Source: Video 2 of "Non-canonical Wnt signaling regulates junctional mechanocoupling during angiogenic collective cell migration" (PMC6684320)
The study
The authors scratch confluent monolayers of human umbilical vein endothelial cells (HUVECs) and study how cells behind the wound edge coordinate polarity and migration. They test non-canonical Wnt signalling, using siRNA knockdowns, and look at junctional proteins and the small GTPase Cdc42.

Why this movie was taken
To view a Cdc42 sensor in live wounded monolayers. Cells received control siRNA (siControl) and express Cdc42-2G, a FRET biosensor for active Cdc42. Only the ECFP fluorescence is shown, in grey scale, not the FRET ratio, so brightness alone does not directly report Cdc42 activity. The single panel is a crop of Video 1 at an interface between a leader cell (first row at the wound) and a follower cell (behind it); the frames do not label which is which. Widefield, 63x objective; photobleaching corrected. Acquisition is stated as 5 min at 1 s intervals, but the file has 90 frames, so time per frame is uncertain. Scale bar 5 µm. Whether the grey scale is inverted is not stated.

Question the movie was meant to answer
How is the sensor signal distributed around a leader-follower interface, and does it change over time?

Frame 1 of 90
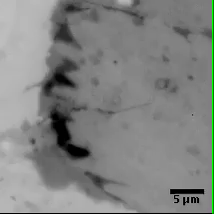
Endothelial cells closing a scratch move as a sheet: leader cells crawl into the free space while followers stay attached to them through VE-cadherin junctions, and each cell must polarise despite being held by its neighbours. Cdc42, a small GTPase, cycles between GDP-bound and active GTP-bound forms; in other cells the active form drives filopodia and actin assembly through effectors such as N-WASP and helps set front-rear polarity. This movie asks where its sensor sits at a leader-follower interface when Wnt signalling is intact (siControl).

One HUVEC fills most of the view and meets a paler neighbour with less sensor. The wider field of Video 1 settles two points: the cell-free wound is palest there, so dark means more ECFP, and the sensor-rich cell is in the second row, so it is the follower and its pale neighbours at this margin lead. The follower concentrates sensor in dense patches and inward-pointing wedges just inside its front margin, while its interior is nearly uniform. A thin, filopodium-like process reaches several micrometres across the boundary, and a broad, thin lobe, probably lamellipodial, spreads beside it. The patches may be ruffles, or folded junction membrane: in other endothelial sheets, junctions pulled into followers are highly folded (PMC13404086). Stacked membrane alone would raise the signal, so ECFP intensity cannot show that Cdc42 is active there.

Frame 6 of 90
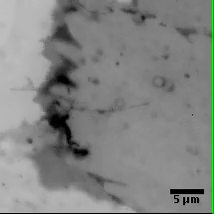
The cell is remodelling its margin within seconds (about 4 to 17 s, depending on the true frame interval), fast enough for actin turnover and membrane folding, without new protein synthesis. The dense band beside the contact progressively thins: its broad middle becomes a narrow strand and its inner end shrinks, while its outer end stays as a compact, spiky node. A faint veil appears on the margin side of the strand, which fits a ruffle or fold partly flattening, though local loss of sensor from the membrane is possible.

The filopodium-like process lengthens by about 2 µm over the neighbour and gains a side branch, and the margin beside it bulges out slightly. Active Cdc42 could drive such protrusion, but this signal cannot test that. The broad lobe barely moves, so remodelling is local. Deeper in the cell, rings with pale centres are now clear; these are probably sensor-coated vesicles, perhaps macropinosomes, since Cdc42 is also found on endosomes in other cells (PMC6646525).

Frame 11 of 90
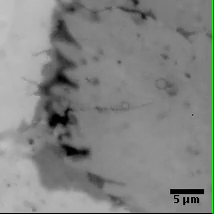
The contact-side folds are breaking up and re-forming, so this cell's sensor-rich structures turn over within seconds. The thin strand first detaches from the inner node, then collapses into the outer node, leaving small loops in the gap and a faint veil on the cell-interior side. The inner node, which had been shrinking, now lengthens toward the margin. Local growth alongside loss fits membrane folding and unfolding over dynamic actin, but it does not balance: the area of densest signal along the whole contact falls by about a fifth, so some net flattening or loss of sensor also occurs.

The protrusions over the neighbour are exchanged too: the original straight branch retracts, its side branch persists and extends, and a new filopodium-like process emerges farther along the same margin. A thin sheet spreads between the older process and the outer node, while the broad lobe still holds its place. One ring-shaped vesicle shifts inward by nearly 1 µm beside a thread-like structure, possibly transport, though drift of the overlying membrane could also move it. Cdc42 activity remains untested here.

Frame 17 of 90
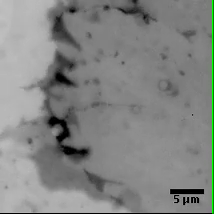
The cell is rebuilding its contact-side fold while local protrusions spread and collapse within about 5 to 21 s. The loops beside the outer node thicken and join it, so a sensor-rich band now curves around a pale pocket and almost reaches the inner node. This renewed build-up shows that loss is not one-way at this spot, although the dense signal along the whole contact does not recover. The pocket could be fluid enclosed by a ruffle, as in early macropinocytosis, or a thin or open spot in the cell; closure is not visible.

Along the margin, the newest filopodium-like process disappears as a thin sheet fills in beside it. That sheet then retracts, leaving the older process on a tapered base, while the sheet nearer the outer node withdraws by about 1 µm. A new thin lobe appears farther along the cell edge, past the stable broad lobe.

The small ring travels roughly 1.5 µm inward along the thread while a larger nearby vesicle moves much less, favouring transport over drift, probably on a microtubule.

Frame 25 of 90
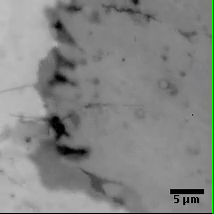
The cell pushes a new lamella-like sheet over its neighbour while compacting its contact-side fold. The sheet spreads beside the older filopodium-like process and advances about 1.5 µm in 6 to 25 s, plausible for branched-actin protrusion. That process becomes thinner and straighter and lengthens by at least 3 µm, mostly within two or three frames, and a second process several micrometres long appears almost at once beside the outer node. Both changes look fast for actin elongation alone, so swinging into focus or emerging from a collapsing thin sheet probably contributes.

The sensor-rich band around the pale pocket breaks into beads, then condenses into one mass as the pocket narrows to a sliver. This favours a collapsing fold, though macropinocytic closure remains possible; no vesicle is seen leaving.

The broad lobe stays stable. The small ring moves inward under 1 µm, then pauses just off the thread, making transport along that thread less certain.

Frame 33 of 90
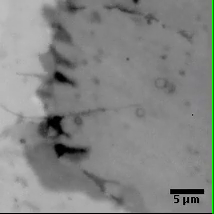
The cell switches where it protrudes: the sheet built earlier collapses while the long-stable broad lobe begins to advance. The sheet withdraws into two short lobes separated by a notch, and its filopodium-like process pivots and looks shorter, mostly in two frames, probably because its base lost support. Next to the outer node, a small area just beyond the retreating margin becomes paler than the neighbour around it, so the neighbour may be thin there or the contact may be loosening. The broad lobe fills out its flank by about 0.5 to 1 µm with a smooth edge, as expected if branched actin extends it. The process beside the outer node now reaches farther and bends, perhaps where it touches the neighbour.

The outer node reopens on its margin side, where a mottled rim curves around a new pale pocket, again resembling a ruffle cup. On its inner side, the faint veil progressively rounds up into a ring about 1 µm wide. This is the best macropinosome candidate so far, though sealing is not resolved.

The thread now reaches almost to that node. Because the sensor marks it, it is more likely a membrane tubule or fold than the microtubule suggested earlier. The small ring beside it stays nearly still.

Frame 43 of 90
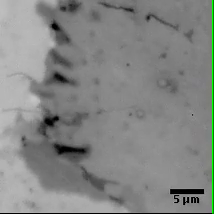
The cell dismantles its ruffle-like cup and shifts protrusion to another stretch of margin, over about 8 to 34 s. The mottled rim contracts, the pale pocket disappears and the inner arm of the outer node detaches, leaving a small, beaded remnant. Meanwhile the ring called a macropinosome candidate stretches into a triangle, then opens into an irregular loop continuous with faint strands. I would now read it as a membrane fold or tubule; it neither stays round nor moves inward as a sealed vesicle. The neighbouring thread fades and fragments, consistent with unfolding or loss of focus.

Of the two lobes left earlier, one flattens while the other advances about 1 to 1.5 µm, and the filopodium-like process now arcs from its tip. Local branched-actin assembly probably drives this. The broad lobe slows. Thin sensor-rich strands also sharpen deeper in the cell, so folding is not confined to this contact. None of this reports Cdc42 activity.

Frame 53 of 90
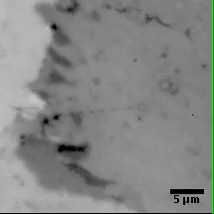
The cell closes a gap in its leading margin while breaking down folds behind it, over about 8 to 34 s. A thin sheet fills the notch beside the advancing lobe and joins it into one pointed lamella; the arcing filopodium-like process shortens to a stub, probably absorbed by the sheet or retracted. Just behind, a dense wedge turns mottled and fades, so unfolding could supply membrane, though coincidence or defocus is possible. Protrusion stays local: the margin beside the outer node withdraws slightly, while the broad lobe creeps forward by less than 1 µm.

The outer node separates into two compact beads, and the irregular loop condenses into a round patch, then a wedge, further supporting a labile fold. The fold nearest the broad lobe spreads toward the margin, then narrows, while the neighbouring dense bar persists, so fold lifetimes differ.

The thread is again continuous, so its earlier fading was probably focus loss. The small ring moves to its inner end, reviving possible transport or a tubule-vesicle connection.

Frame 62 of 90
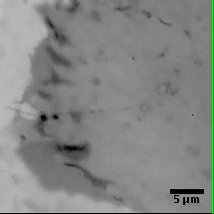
The cell converts its pointed lamella into a broad sheet, advancing about 2 µm over, or under, its neighbour. The advance comes in a burst: a thin spike grows from the lamella and is lost, then within about two frames a rounded lobe bulges out by over 1 µm and merges with a second lobe extending toward the outer node. Branched actin probably drives this, although at 1 s per frame it would be unusually fast. The sheet covers most of the pale area beside the margin and narrows the rest to a slit beside the node, crossed by its long processes. In other endothelial monolayers, such sheets cover weak or open junction sites and form new VE-cadherin adhesions (PMC7815704); adhesion is not marked here.

The sheet, like the broad lobe, carries more signal than the cell interior. Overlap with the neighbour's sensor-bearing membrane could explain this without Cdc42 recruitment or activation.

Folds behind the sheet thin only modestly, giving weak support to membrane supply from unfolding. Farther along the margin, a dense dot stretches into a strand, while the persistent bar loosens at its ends. The outer bead regains a hooked tail, so rebuilding continues there, while the broad lobe barely moves.

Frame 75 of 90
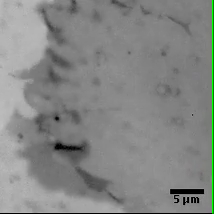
The cell reshapes its new sheet from within, withdrawing one flank while protruding from the corner this leaves. The flank farther from the outer node retracts about 1.5 to 2 µm, exposing short-lived thin processes. A filopodium-like spike then grows roughly 2 to 3 µm from the corner and widens at its base into a tapered lobe. Branched actin probably fills in around the spike, although retraction around a stiff core could also shape it. The margin on the other side of the outer node spreads slightly, whereas the broad lobe's outer corner thins and frays.

The outer bead disperses into a mottled patch as its long processes disappear, while the inner bead persists and the nearby bar condenses, so fold turnover remains local.

The small ring, already clear of the thread, travels inward about 5 µm in 10 to 42 s, including a step of nearly 2 µm between successive images, while the larger ring nearby stays put and the thread's inner end recedes toward the contact. This strongly favours vesicle transport, probably microtubule-based, over drift or a lasting tubule attachment. Its origin at the contact was not seen.

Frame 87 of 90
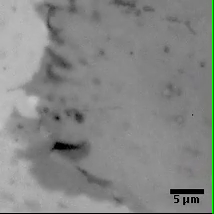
The cell dismantles its leading sheet in stages over about 10 to 42 s. The tapered lobe collapses first, baring a filopodium-like process that lengthens to roughly 4 µm. Over about five successive images the sheet then withdraws by up to 2 µm beside the outer bead, leaving a pointed lamella and a bay; the process pivots and shortens as its base moves. Net actin disassembly, rearward flow or loss of adhesion could drive this.

The retreat uncovers an area paler than the surrounding neighbour, in the same place where one lay before the sheet spread, so it was probably hidden by the sheet rather than torn open now. It is still much closer to the neighbour's signal than to that of the cell-free wound in Video 1, which favours a thin neighbour over a fully open gap; junctions are not marked.

The mottled patch at the retracting edge condenses into a strand, then a dense bead, and fades to a small ring. The bar thickens at its outer end while the fold near the broad lobe narrows. Membrane crumpling during retraction could explain such brief enrichment without Cdc42 activation. Deeper rings make no further long run, so the earlier vesicle travel was episodic.

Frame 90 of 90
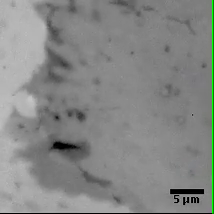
The cell reshapes its lamella over about 2 to 8 s, and its net retreat has stopped. The corner between the blunt tip and the bay withdraws by up to about 0.7 µm, yet the inner edge of the bay creeps outward by roughly 0.3 to 0.5 µm and the opposite flank fills out locally by about 0.5 µm with a finely toothed edge, probably through local actin assembly. The filopodium-like process pivots toward the bay. The pale area persists, but the cell has begun to narrow it from its own side.

Folds behind the edge diverge again: one wedge stays dense as the fold nearer the bay fades, the small ring beside the bay is nearly lost, and the persistent bar loses its inner hook. A small vesicle-like spot deeper in the cell shifts inward by about 1 µm and becomes fainter and longer, a possible short transport run.

Across the movie, the sensor stays concentrated in folds and ruffle-like structures at this follower's front, but their fine pattern changes within seconds and the densest ones have mostly thinned. This shows dynamic membrane, not where Cdc42 is active.

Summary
Endothelial cells hold each other through junctions while using actin to reshape contacting membranes. In the wider field of Video 1, this siControl cell lies behind the first row, so the movie shows a follower's front repeatedly rebuilt against paler leader cells. Every fifth frame repeats the one before, leaving 72 distinct images; times assume 1 s per image, or about 4.2 s if they span 5 min.

By frame 17 (13–55 s), the follower had remodelled its largest sensor-rich fold around a pale pocket. By frame 43 (34–144 s), a beaded remnant replaced the cup, while the broad lobe had advanced and another protrusion carried an arcing, filopodium-like process. By frame 62 (49–207 s), the cell had filled a broad sheet over or under its neighbour; by frame 90 (71–300 s), much of it had withdrawn. Branched actin probably drove spreading, with disassembly, rearward flow or lost adhesion allowing retraction.

The contact ended with far fewer dense folds, although one bar persisted throughout. Meanwhile a small ring, probably a vesicle, moved inward episodically. Protrusion cycles left a modest net gain: the margin ended about 1 µm farther forward along the sheet and somewhat more along the broad lobe.

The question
The movie answers this partly. Dark means more ECFP, since the cell-free wound is palest in Video 1. The sensor is unevenly distributed: it is densest in patches just inside the follower's front margin, intermediate in the broad lobe and lower in most of the interior (frame 1). The pattern changes on two time scales. Individual folds curve, bead and re-form within seconds (frames 17, 43 and 62). More slowly, the area of densest signal falls from about 31 to 4 µm², mostly by frame 62, while the interior stays constant. The front of a second sensor-rich cell and this cell's rear also fade in Video 1, so a field-wide effect, such as focus drift, bleaching correction or a response to imaging, is possible.

The movie cannot show whether Cdc42 is recruited or activated, because folds and overlapping membranes also raise ECFP. Folded junction membrane is known at other endothelial leader-follower contacts (PMC13404086). Video 3 shows the FRET ratio in this same cell: early on it is higher in the front half, including this margin, than at the rear, then falls throughout in a recording not corrected for bleaching. That suggests a more active front but does not assign activity to single folds.

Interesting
1. Sheets across the contact. The follower's sheet spreads and withdraws just outside a row of folds. It could be a junction-associated intermittent lamellipodium, which in other endothelial work overlaps the adjacent cell and renews VE-cadherin contacts (PMC7815704), or a cryptic lamellipodium beneath the cell ahead, as in epithelial sheets (PMC8784505). Confidence is moderate for cyclic protrusion, low for this identity. Image VE-cadherin and Arp2/3 with the sensor, and inhibit Arp2/3.

2. Episodic vesicle travel. The small ring travels roughly 10 µm inward overall, while a larger ring shifts only about 1 µm. This suggests selective transport, perhaps of endocytosed membrane. Confidence is high for movement, moderate for microtubule transport, low for origin. Track it with dextran, Rab5 and microtubule markers, with and without nocodazole.

3. A pale area covered and uncovered. The pale area beside the outer node is present by frame 33, is largely covered by the spreading sheet at frame 62 and reappears in the same place by frame 87. It lies where a pale slit between two leaders reaches this cell in Video 1, so it could be a weak junction or thin neighbour; its signal is still far from that of the wound. Confidence is high for the recurrence, low for identity. Label both membranes and VE-cadherin, and image in three dimensions.

